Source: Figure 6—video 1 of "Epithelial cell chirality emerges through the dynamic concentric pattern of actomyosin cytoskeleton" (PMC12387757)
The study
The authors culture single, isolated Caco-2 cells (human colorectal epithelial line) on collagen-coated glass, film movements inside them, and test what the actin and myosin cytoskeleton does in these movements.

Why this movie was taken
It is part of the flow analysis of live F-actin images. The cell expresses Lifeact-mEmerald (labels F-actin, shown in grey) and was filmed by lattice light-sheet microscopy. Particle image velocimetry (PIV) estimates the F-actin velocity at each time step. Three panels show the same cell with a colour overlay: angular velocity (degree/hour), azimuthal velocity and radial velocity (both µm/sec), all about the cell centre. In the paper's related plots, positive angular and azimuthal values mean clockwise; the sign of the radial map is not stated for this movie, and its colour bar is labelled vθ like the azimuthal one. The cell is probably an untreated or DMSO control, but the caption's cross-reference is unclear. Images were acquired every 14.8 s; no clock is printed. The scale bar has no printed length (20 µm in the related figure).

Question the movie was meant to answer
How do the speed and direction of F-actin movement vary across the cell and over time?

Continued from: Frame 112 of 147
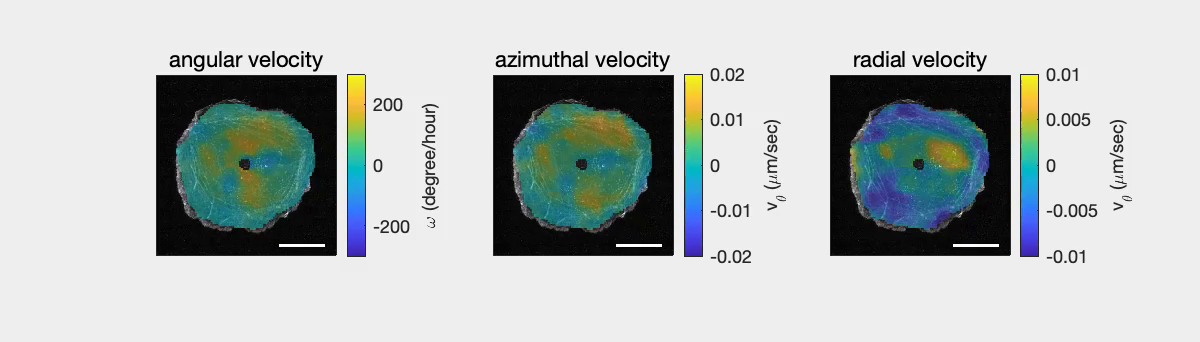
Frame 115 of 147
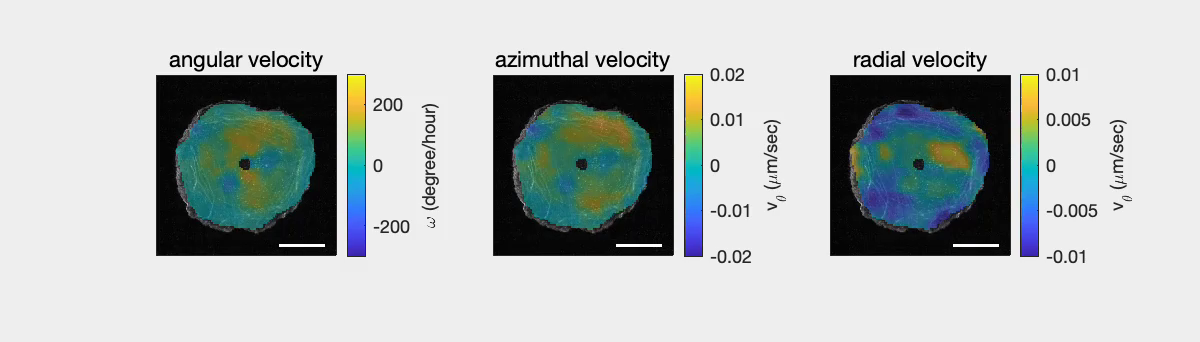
The clockwise actin swirl weakens a little further over one 15-s step, as the inward supply across the cell fades. The outward patch toward the puncta-rich flank persists with a slightly lower peak, while the inward region on the lower opposite side retreats from the centre. Anticlockwise motion there strengthens slightly, so actin in this sector now moves more around the centre than toward it, and a single drift across the cell explains little of the pattern.

Below the centre, clockwise flow still runs against this anticlockwise patch, so actin converges between them. Faint outward values appear nearby, perhaps because some of the meeting network is deflected outward, although they barely exceed zero and no actin build-up is visible.

Clockwise flow beside the opposite flank's bundles fades further as the anticlockwise patch at its upper rim becomes clearer, whereas clockwise flow across the upper interior persists. The swirl is therefore interrupted by countercurrents, but clockwise motion still covers about 80% of the mapped area and rotation still describes the inner network better than translation does.

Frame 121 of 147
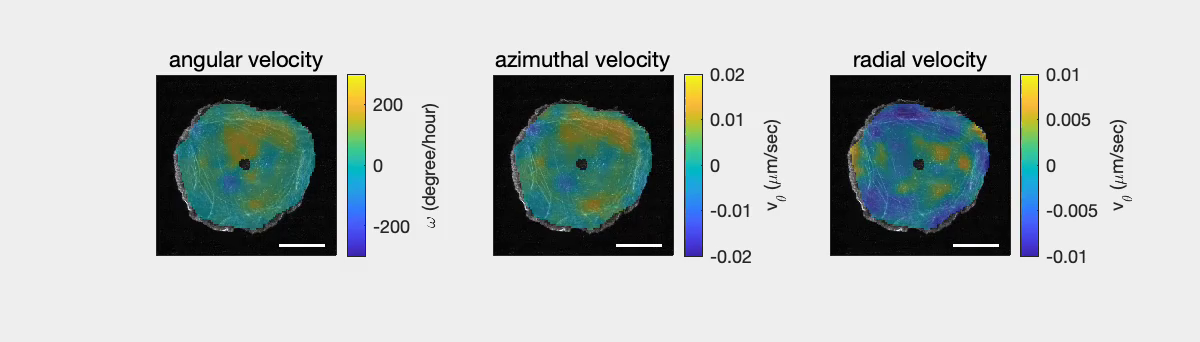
The inner actin network's clockwise turning falls by more than a third over about 30 s, and a slow drift toward the puncta-rich side takes its place. Outward flow breaks into smaller sites: the patch on the puncta-rich side narrows, then splits into two islands, while two faint patches below the centre strengthen. These lower patches support the earlier suggestion that the converging network is deflected outward, but the weakening flow on both sides of that meeting point also fits a drift tilting slightly toward the lower edge.

Actin supply has shifted rather than simply failed: inward motion fades on the lower opposite side but appears just beside the centre. Local differences in myosin pull or crosslinking could fragment the flow, although PIV noise may contribute to such small islands.

Clockwise flow persists across the upper interior and the outer upper arc, so the cell average stays clockwise. At the upper rim beyond the puncta-rich sector, an outward strip grows while the cell edge there moves out by about 1 µm after a long retreat, so this is renewed local protrusion outpacing retrograde flow.

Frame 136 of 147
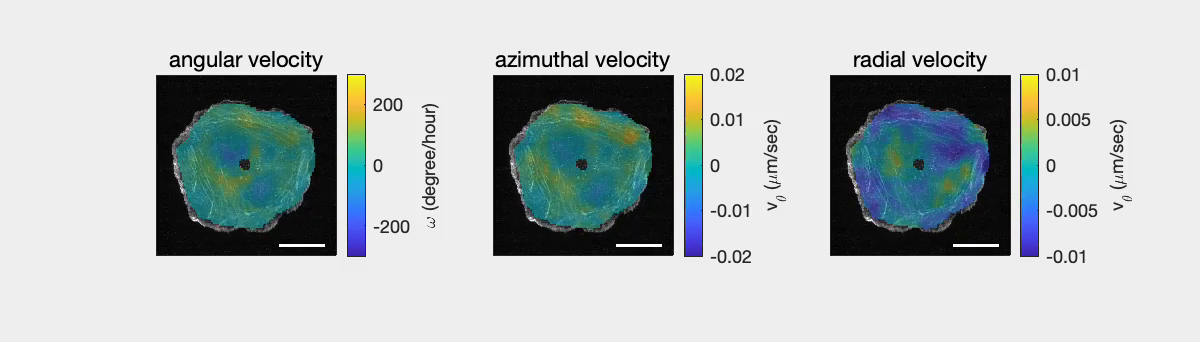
The inner actin network mostly reverses its drift over about 74 s, from the puncta-rich flank back toward the opposite one. In the first 40 s or so, clockwise motion above the centre and the outward islands beside it fade, leaving little inner turning. Inward motion then spreads from the puncta-rich flank, followed by outward motion on the other side of the centre, anticlockwise motion above and clockwise below it, which together fit one drift. The drift falls to about 0.0006 µm/s before it rebuilds, so the old flow stalls rather than turning steadily. Dominant myosin pull probably relaxed before another side took over; changing adhesion could do the same.

Actin below the puncta-rich sector still combines outward and anticlockwise motion, so it keeps the old heading and shears against the reversed network. The other outward island below the centre fades, arguing against a sustained tilt toward the lower edge.

Clockwise flow persists in the outer upper arc, narrower but outlasting the reversal, so it is partly independent of the drift. The outward strips at both rims fade; at the rim beyond the puncta-rich sector the cell edge, after advancing further, has stopped moving.

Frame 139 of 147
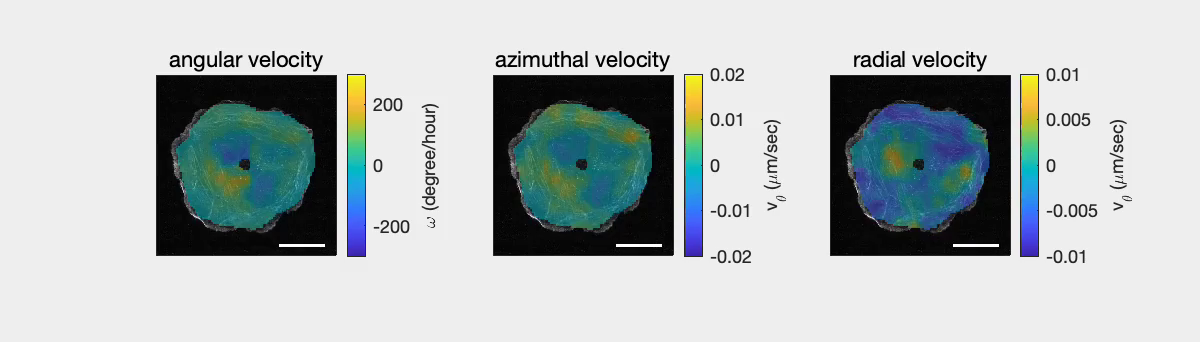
The inner actin network strengthens its reversed drift over one 15-s step, to about 0.003 µm/s. On the side facing the flank opposite the puncta-rich sector, the outward patch intensifies and widens toward the centre, while anticlockwise motion above the centre and clockwise motion below it both grow. Inward motion persists on the puncta-rich side and spreads toward the centre. All four changes fit one faster translation rather than spin, probably because myosin pull toward that flank is rising or adhesion resisting it is easing.

Below the puncta-rich sector, the old outward flow pales inside but persists beside the curved bundle, so the reversed drift may be eroding it from the centre outward. Anticlockwise motion remains there, keeping the shear.

Clockwise flow in the outer upper arc weakens and becomes patchier, so its independence from the drift does not make it steady. A small outward strip appears at the lower rim, though the cell edge there has not measurably advanced.

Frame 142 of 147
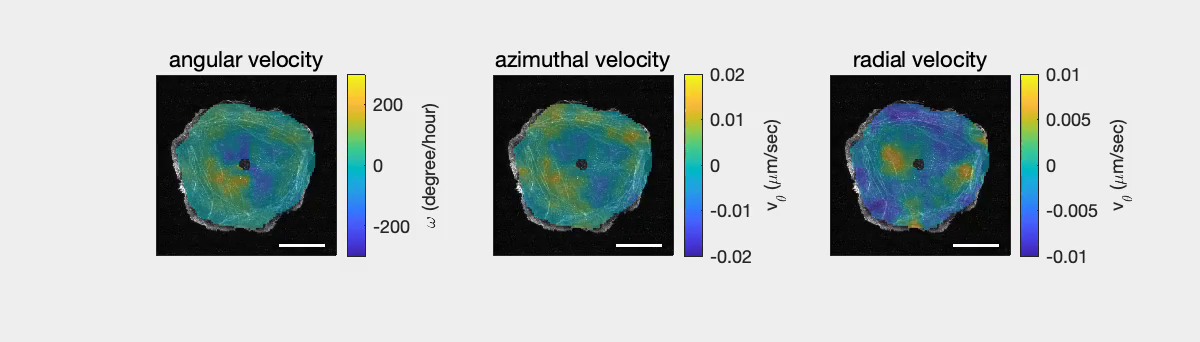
The inner actin network is now pulling apart across its lower half, and its central part has begun to turn anticlockwise, over one 15-s step. Toward the flank opposite the puncta-rich sector, the outward patch persists and clockwise motion below the centre stays strong, so the reversed drift holds there. Below the puncta-rich sector, however, the outward patch strengthens and anticlockwise motion intensifies toward the centre. Actin on either side of the lower midline therefore moves in opposite directions, as in the earlier sideways stretch. The previous suggestion that the reversed drift was eroding this older flow now looks wrong.

Myosin probably pulls toward both flanks, with inflow from above and new assembly filling the gap. Inward flow weakens along parts of the periphery, while small outward patches appear at the upper rim beyond the puncta-rich sector and along the lower edge, with little movement of the cell edge itself. Clockwise flow in the outer upper arc remains, though patchy, so outer and inner actin now turn in opposite senses and no whole-cell swirl forms.

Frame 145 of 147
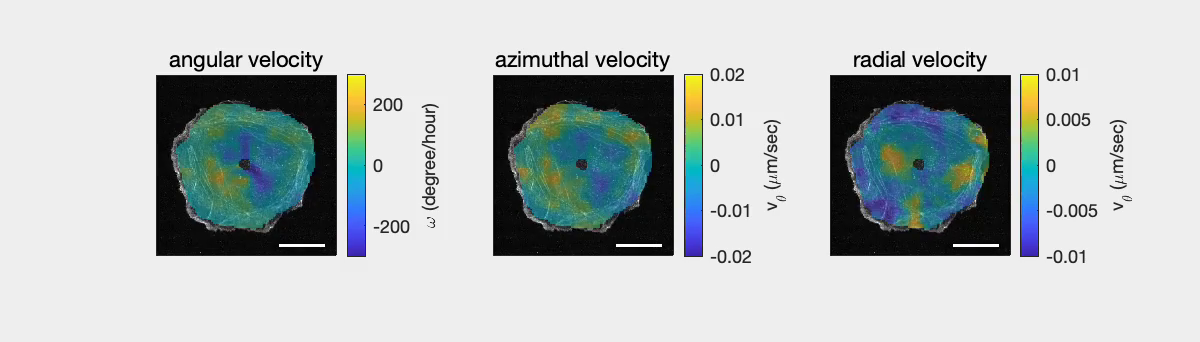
The inner actin network keeps pulling apart over one 15-s step and now also flows toward the lower edge, while its anticlockwise turning strengthens. The outward patch below the puncta-rich sector intensifies and widens against the curved bundle, while the one facing the opposite flank persists. Between them, the small outward islands below the centre join those at the lower edge into one strip, as clockwise motion beside it weakens. Actin there has turned from sideways to edgeward flow, so the sideways stretch has become a three-way spread that no single drift explains.

Myosin probably pulls toward several peripheral sites at once, with continuing inflow from above helping to replace the actin. Inward flow deepens at the lower edge on the opposite flank, right beside the strip, so edge flow is set locally. Outward motion also grows at the upper rim beyond the puncta-rich sector, with little change in the cell edge.

Clockwise flow in the outer upper arc remains, though patchy, and keeps the cell's average turning slightly clockwise, while the centre turns anticlockwise at about 40 degrees per hour. Inner and outer networks are therefore counter-rotating rather than forming a swirl; strong anticlockwise motion in the lower puncta-rich side supplies much of the inner turn.

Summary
This isolated Caco-2 cell keeps its F-actin moving for about 12 min: each of 49 time steps, 14.8 s apart, is held for three frames. Its area hardly changes, but its footprint shifts: the edge opposite the puncta-rich sector advances about 5 µm, while the puncta-rich edge retreats about 2–3 µm. Most of the periphery flows inward; this is retrograde flow, probably driven by edge assembly and myosin II pull. The interior behaves differently. An early patchwork became a broad but incomplete clockwise swirl by about 1.5 min, which broke up by 3 min. The inner network then mainly drifted: toward the lower edge (3 min), the flank opposite the puncta-rich sector (4.7 min), the lower edge again (5.5–6 min) and back toward that flank (7.2 min). As this drift stalled, a nearly closed clockwise swirl formed (8–9.5 min, widest at 8.6 min). It faded, drift reversed by 11 min, and the inner network finally spread in several directions while turning anticlockwise inside a clockwise outer zone. Shifting myosin tension or adhesion probably caused these changes, but neither was labelled.

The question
F-actin speed and direction vary strongly across the cell. Typical speed is about 0.005 µm/s (0.3 µm/min), within the slow lamellar range reported in other spreading cells [PMC2535565], and each flow component is mostly below 0.01 µm/s. Local patterns lose their resemblance within about 90 s, although smoothing probably contributes to that memory. Averaged over the mapped area, turning is clockwise at every time step, between about 4 and 52 degrees per hour (mean 27), or only about 5 degrees in all. Frame 1 shows opposing patches, frame 64 inner outward flow meeting edge inflow, frame 91 the sideways stretch, frame 106 the nearly closed swirl and frame 145 inner and outer counter-rotation. Opposite angular signs across the centre often reflect translation, and small radii exaggerate angular values there. One cell cannot establish the chirality of the population.

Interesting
1. Average flow in the upper outer cortex stays clockwise throughout, whatever the inner drift does. It could be a partly independent, chirally biased layer, or actin sliding along the curved bundles. I am fairly sure of the separation, but not of its cause. PIV resolved by height, after subtracting whole-network translation, would test it; formin or myosin inhibition could separate the mechanisms.

2. The second swirl appears as the inner drift stalls, and the final drift reversal also passes through a stall (10.9 min). One-sided pull may mask a weaker chiral drive, or both may depend on the same changing contractile sites. My confidence is moderate for the sequence, low for the cause. Imaging myosin II with traction forces, then inhibiting myosin locally, would show whether force changes precede the flow changes.

3. Outward inner flow repeatedly meets edge inflow near the puncta-rich side's curved bundle, which does not clearly thicken during these episodes. Local disassembly or movement out of plane could balance the supply. I am fairly sure of the opposing directions, less so of how supply is balanced. Photoactivated actin or speckle tracking, with three-dimensional intensity measurements, would test this.

4. The cell edge advances toward one flank and retreats at the other while the inner bundles stay almost in place, so edge movement and inner flow are partly uncoupled. I am confident of the shift. Longer imaging with an adhesion marker would show whether it is the start of migration.

